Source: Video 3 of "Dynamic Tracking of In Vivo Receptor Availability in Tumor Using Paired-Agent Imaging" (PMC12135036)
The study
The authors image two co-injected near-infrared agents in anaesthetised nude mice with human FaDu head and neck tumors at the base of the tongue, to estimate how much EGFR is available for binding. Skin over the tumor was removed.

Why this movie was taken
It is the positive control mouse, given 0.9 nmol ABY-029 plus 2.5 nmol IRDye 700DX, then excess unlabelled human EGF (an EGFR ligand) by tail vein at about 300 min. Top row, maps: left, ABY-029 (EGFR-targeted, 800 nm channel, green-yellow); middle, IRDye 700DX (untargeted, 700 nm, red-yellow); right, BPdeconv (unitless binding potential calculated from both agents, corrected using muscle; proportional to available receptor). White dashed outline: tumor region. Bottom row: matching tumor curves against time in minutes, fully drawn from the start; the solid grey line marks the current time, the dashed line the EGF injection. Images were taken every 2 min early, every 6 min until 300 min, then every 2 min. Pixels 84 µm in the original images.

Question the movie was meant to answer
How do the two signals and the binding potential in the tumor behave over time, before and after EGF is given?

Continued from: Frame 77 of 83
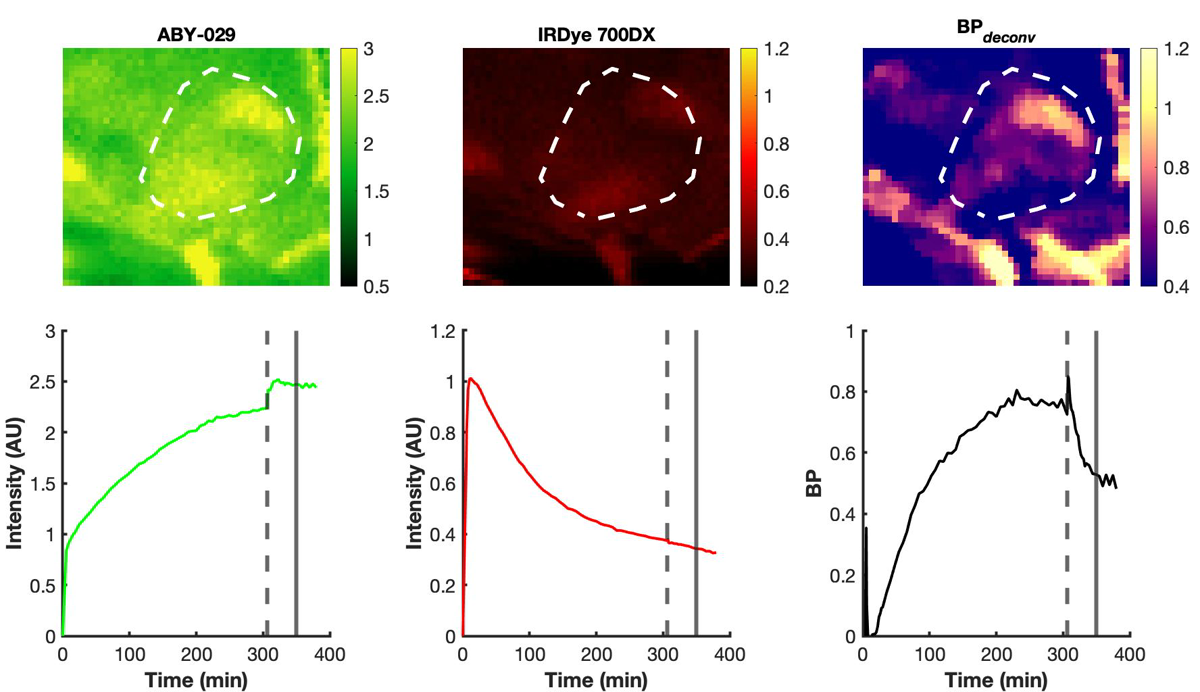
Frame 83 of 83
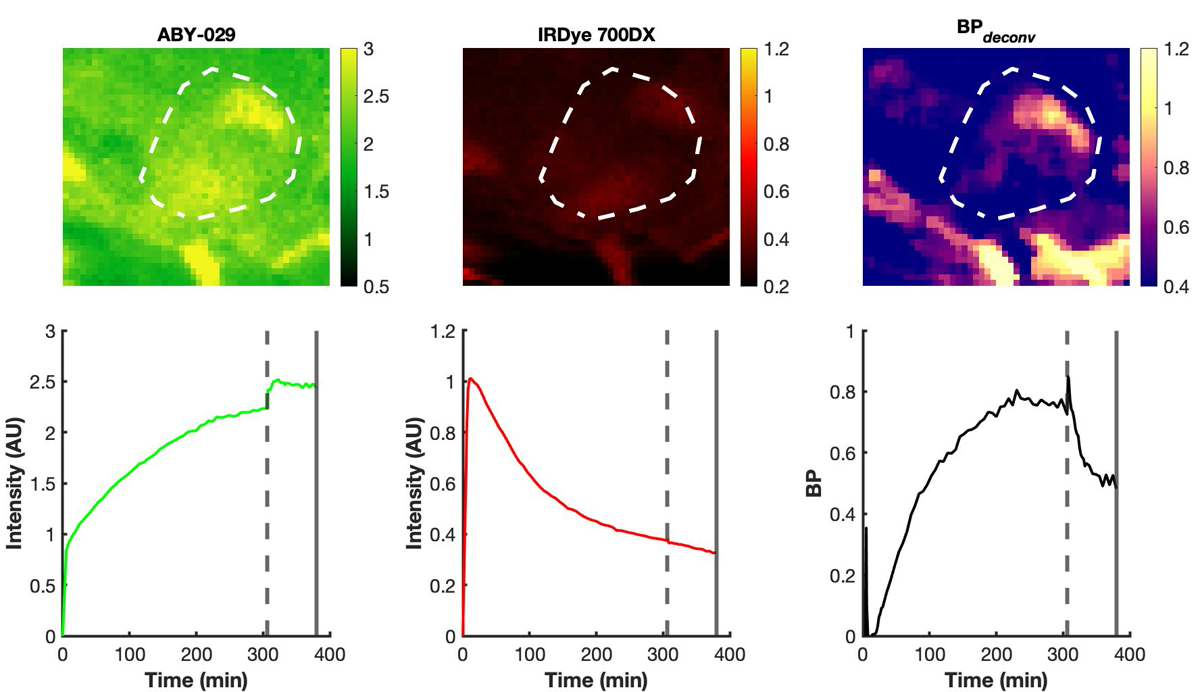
The tumor has settled at a lower level of estimated available EGFR, with no recovery through the end of the movie, about 75 min after EGF. Binding potential now fluctuates between about 0.49 and 0.53, so the final dip is mostly within flicker. ABY-029 stays near 2.45 while IRDye 700DX drains to about 0.33.

The sustained fall of about one third fits EGF still occupying receptor, or internalised EGFR not yet replaced at the surface. The remaining half-unit need not all be free receptor: affibody trapped inside cells or held nonspecifically would also keep it up. The upper core, with its high ABY-029, stays near 0.8 and up to about 1 in spots. It has lost about a quarter of its pre-EGF value against about 40% in the central tumor, so it responds less but does respond; part of its earlier height was hidden by the map's ceiling.

The streak directly below the tumor is still at the ceiling and the lower-right one has climbed, so high binding potential alone does not identify EGFR. In the study's vehicle mouse binding potential stays flat at about 0.7 over the same period and ABY-029 drifts slightly down. Model drift or the injection itself is therefore unlikely to explain the fall seen here, though each condition is represented by one mouse.

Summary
FaDu cells retain ABY-029 through EGFR, while untargeted IRDye 700DX reports delivery and washout; comparing them estimates available receptor. Delivery dominated the first minutes, giving an unstable binding potential. IRDye 700DX peaked at about 10-12 min, then drained to 0.67 by 90 min, 0.44 by 212 min and 0.33 by 380 min. ABY-029 kept accumulating, from about 1.1 at 27 min to 2.23 before EGF. Binding potential rose from 0.1 at 27 min to nearly 0.5 at 90 min, then held at roughly 0.75-0.8 from about 212 min, highest in the upper core (1-1.1) and central tumor (0.9).

After EGF at about 306 min, ABY-029 jumped within two minutes and reached 2.5, and binding potential spiked briefly to 0.85 and fell to about 0.5 by 350-380 min. That fits EGF occupying EGFR and probably driving its internalisation, neither seen directly. The rise in ABY-029 probably reflects affibody displaced from other organs. Both agents are scaled to 1 near 15 min, so their values show relative change, not concentration.

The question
Before EGF, ABY-029 accumulates, IRDye 700DX washes out, and binding potential rises to a plateau (frames 13-55). After EGF, ABY-029 rises and stays high, IRDye 700DX continues draining without a clear break, and binding potential spikes, then falls by about a third without recovery (frames 66-83). The movie answers clearly how the three signals behave in this mouse. In the study's vehicle mouse ABY-029 shows no step and binding potential stays flat at about 0.7, so the abrupt changes here are unlikely to be injection or model drift. Whether the fall measures receptor quantitatively is only partly answered: neighbouring tissue also fades, the muscle correction must absorb a second pulse of ABY-029, and each movie is one mouse. Occupancy and internalisation cannot be separated.

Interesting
First, ABY-029 rises after EGF in tumor and surroundings while IRDye 700DX does not, and proportionally more in weakly binding tissue (about 30% by 350 min) than in tumor (about 10%). EGF may release affibody from EGFR-rich organs such as liver, sending a second pulse through plasma; liver is a known depot for related affibodies (PMC6162391), and unlabelled affibody given beforehand lowers liver uptake in mice (PMC6424230). I am fairly confident; serial plasma sampling with liver imaging, and a non-binding affibody control, would test it.

Second, the upper core loses about a quarter of its binding potential, staying near 0.8 and up to 1 in spots, while the central tumor loses about 40%, to about 0.5. The core may receive less EGF, carry more receptor or hold internalised affibody, and the map's ceiling hides part of its starting height. The pattern is clear, its cause uncertain. Labelled EGF, with staining for total and phosphorylated EGFR and surface stripping of bound affibody in matched sections, could separate these.

Third, the lower tumor end accumulates much ABY-029 yet has low binding potential, because it also retains IRDye 700DX. Slow drainage or high interstitial volume is likely, though fewer receptors remain possible; I am moderately confident. Vessel and lymphatic staining, perfusion imaging and regional EGFR measurement would test this.

